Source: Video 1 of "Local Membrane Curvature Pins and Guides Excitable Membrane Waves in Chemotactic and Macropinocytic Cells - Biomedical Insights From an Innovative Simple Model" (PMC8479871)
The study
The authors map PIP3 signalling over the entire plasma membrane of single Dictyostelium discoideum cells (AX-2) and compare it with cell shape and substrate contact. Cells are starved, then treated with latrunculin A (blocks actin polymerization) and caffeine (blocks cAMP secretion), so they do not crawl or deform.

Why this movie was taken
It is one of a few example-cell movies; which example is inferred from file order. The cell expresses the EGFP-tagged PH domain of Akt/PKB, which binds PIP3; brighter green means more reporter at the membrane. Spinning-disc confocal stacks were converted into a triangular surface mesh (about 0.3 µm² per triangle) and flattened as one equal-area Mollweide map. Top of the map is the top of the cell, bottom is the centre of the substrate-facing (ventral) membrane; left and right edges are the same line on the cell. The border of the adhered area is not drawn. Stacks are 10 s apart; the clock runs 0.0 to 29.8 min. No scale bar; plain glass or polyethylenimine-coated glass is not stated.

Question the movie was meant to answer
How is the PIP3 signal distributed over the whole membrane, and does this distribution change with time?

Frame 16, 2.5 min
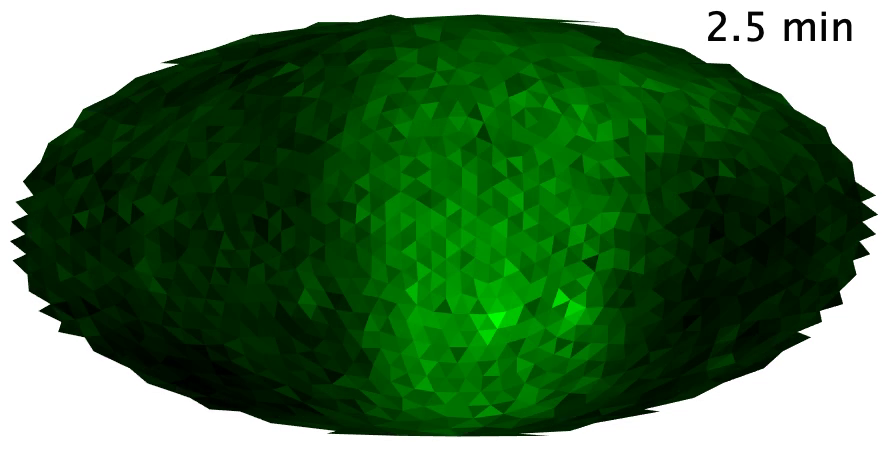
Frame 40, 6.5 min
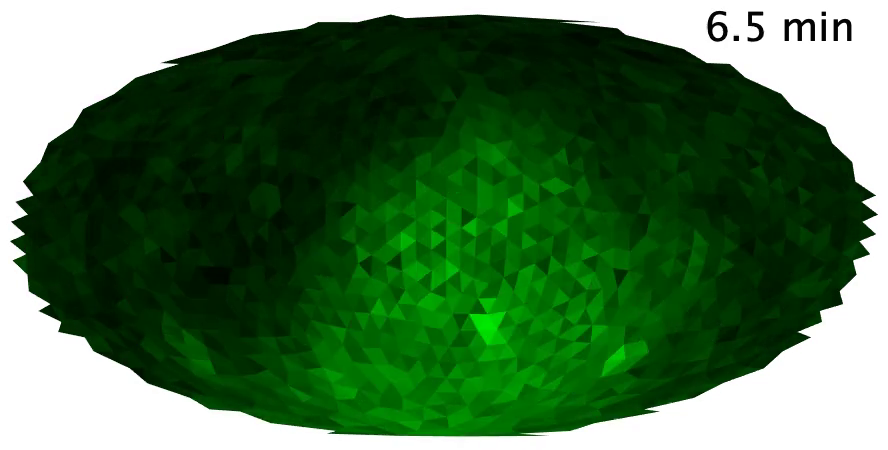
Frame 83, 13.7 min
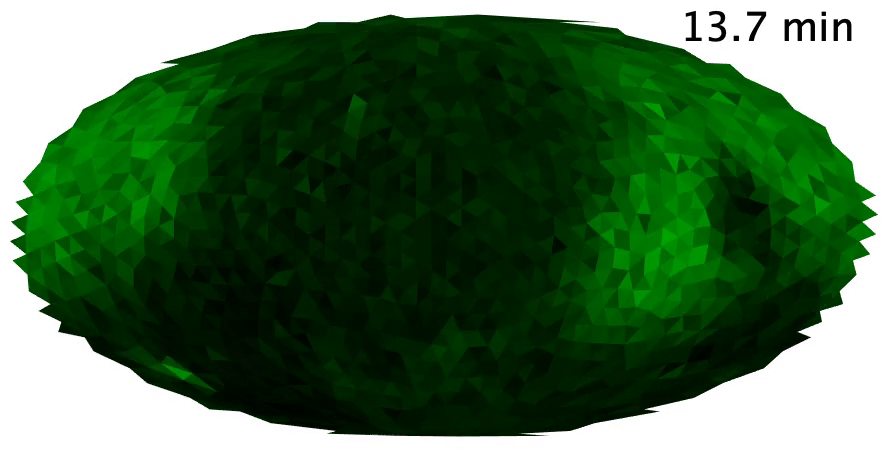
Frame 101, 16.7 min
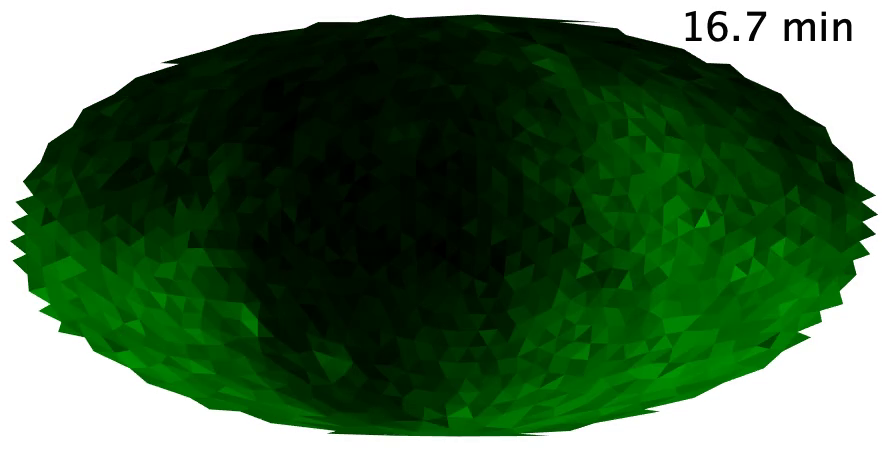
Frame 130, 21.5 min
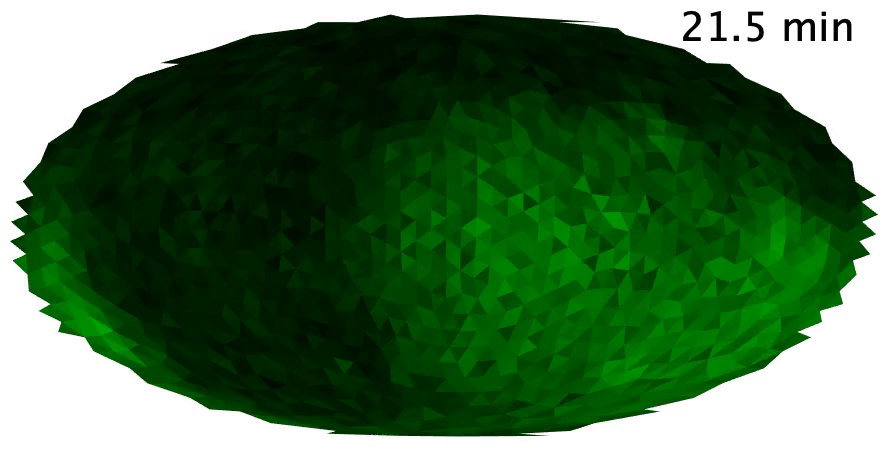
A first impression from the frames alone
The handedness reversal may be a tilting rotation axis rather than a wave bouncing back. Seen: the domain goes from the neighbouring flank (12.7 min) to the upper cell (13.5 min), down the far flank and seam side (13.7 to 14.3 min), and back onto the neighbouring flank by about 15 min. This is a closed loop through the cell top, joining the earlier circuits to later ones of opposite sense. Inference: the circulation axis may tip from near-vertical through a strongly tilted orientation until its sense around the vertical axis is reversed. A band with two free ends on a closed surface can be treated as a pair of oppositely rotating wave tips, so migration of those tips could produce the reversal without any stop or chemical switch. This gives a geometric alternative to a block at one place.

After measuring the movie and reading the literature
Rotating signal wave reverses by tipping over
On one drug-rounded amoeba, a band of PIP3 signal that circled the cell one way travelled once over the top and then circled the other way, its two ends trading hemispheres without the wave dying out; the paper's Figure 5 already draws this event.

In this latrunculin-treated Dictyostelium cell, a broad band of PIP3 reporter circles the membrane about every two to three minutes, one way for the first ten minutes and the other way from about fifteen. The first reader proposed that the rotation axis tips over. This is one event in one cell, and why it happened is untested.

The observation holds. On the sphere, the domain goes from the underside (frame 71) up the neighbouring flank (75-78), over the top (80-82), down the far flank and seam (83-89) and back to the neighbouring flank (90-92), without going out (raw frames).

First, what counts against the geometric reading or fails to decide it. Exchange of the two wave tips is not enough on its own: a simulated bounce also swaps them, though within about eight frames. With light smoothing the positive tip jumps 66 degrees at frame 89 and an extra pair appears at frame 84; Morlet phase adds spurious pairs at frames 88-91. A repeat with six smoothing settings found an extra pair in one and large steps in two, so a brief handover between tips remains possible. Tip height during the turn also depends on the phase method.

What counts for it: circulation stays at 0.72 or more (40 s smoothing; 0.55 at 100 s) while its vertical part changes sign. The axis moves no more than 11 degrees per frame and 115-121 degrees in all. Simulated bounce and reignition fall to 0.01-0.25, a simulated tilt stays at 0.91. No frame lacks a tip pair, whereas simulated reignition loses it for about ten frames. A small bright spot stays low near the seam while the domain goes over the top, which argues moderately against the cell itself rolling.

It does not repeat. Near 23 min this cell's axis tilts and recovers without reversing. Neither other movie shows a comparable reversal (0 of 2): Video 3 changes sign seven times, but with an axis always far from vertical; Video 2 has no coherent rotation.

Nor is it new. The paper describes this direction change between the 10th and 15th minute by rotation around a phase singularity, and Figure 5D draws one tip descending to the contact perimeter as the other rises. It omits tip sign, axis and circulation, and stresses pinning at the perimeter, which the movie neither proves nor excludes as the cause. Later simulations describe tip pairs at the poles or equator, the states this event connects. The finding is a sound geometric rewording of a published figure with modest numbers added.

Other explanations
1. Bounce or block at one longitude: against, circulation never collapses and the domain crosses the top; about 0.05. A block that starts the tilt is a different matter and is untested.
2. Front dies and a new one ignites: against, no extinction and no frame without a tip pair; about 0.05.
3. Tilt with a brief tip handover (a new pair born, one old tip annihilated, frames 84 and 88-91): not excluded; about 0.2-0.25. It overlaps the main explanation.
4. Pinning at the contact perimeter as the driver (authors' reading): compatible. From about 15 to 21 min the + tip does sit low (mostly lat -50 to -72). During 11.5-14.7 min it lies mostly between -20 and +36 by Hilbert, about -20 to -50 by ridge Morlet, and lower still (to -84) by fixed-period Morlet. Not settled here.
5. Cell body rolling with the domain: a small bright spot near the seam is detected at lat about -20 to -53 in most of frames 76-88 while the domain passes over the top. Spot identity is not proven and it wanders, so this is moderate evidence against rolling; about 0.03.
6. Map distortion at pole or seam: excluded by working on the sphere.

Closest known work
Nearest: PMC8479871 (source, opened): same cell, same event, phase maps with both tips drawn. Left as new: tip signs, a measured axis path and maintained circulation, which are added numbers on a published event. PMC11079865 (opened, partly read): simulated PIP3 waves with a tip pair of opposite rotation, at top and bottom for longitudinal waves and near the equator for transversal waves, the two states this tilt connects; in its large simulated cells direction is stable once set, and no spontaneous reversal was seen in the passages read. Hörning and Shibata 2019 is cited by both but was not found by search, so not opened. PMC10896354 (abstract only): annihilation of spiral tip pairs in cardiac models, a general parallel.

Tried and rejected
Tip counting on synthetic data with unsmoothed noise gave dozens of false tips, redone with matched smoothing. Per-node Morlet ridges, closest to the paper's method, gave up to 6 pairs in frames 69-95, so Hilbert and fixed-period versions were run beside it. Whole-map bright spots were too scattered as fiducials; a local search near the seam was more useful. First script failed on an import.

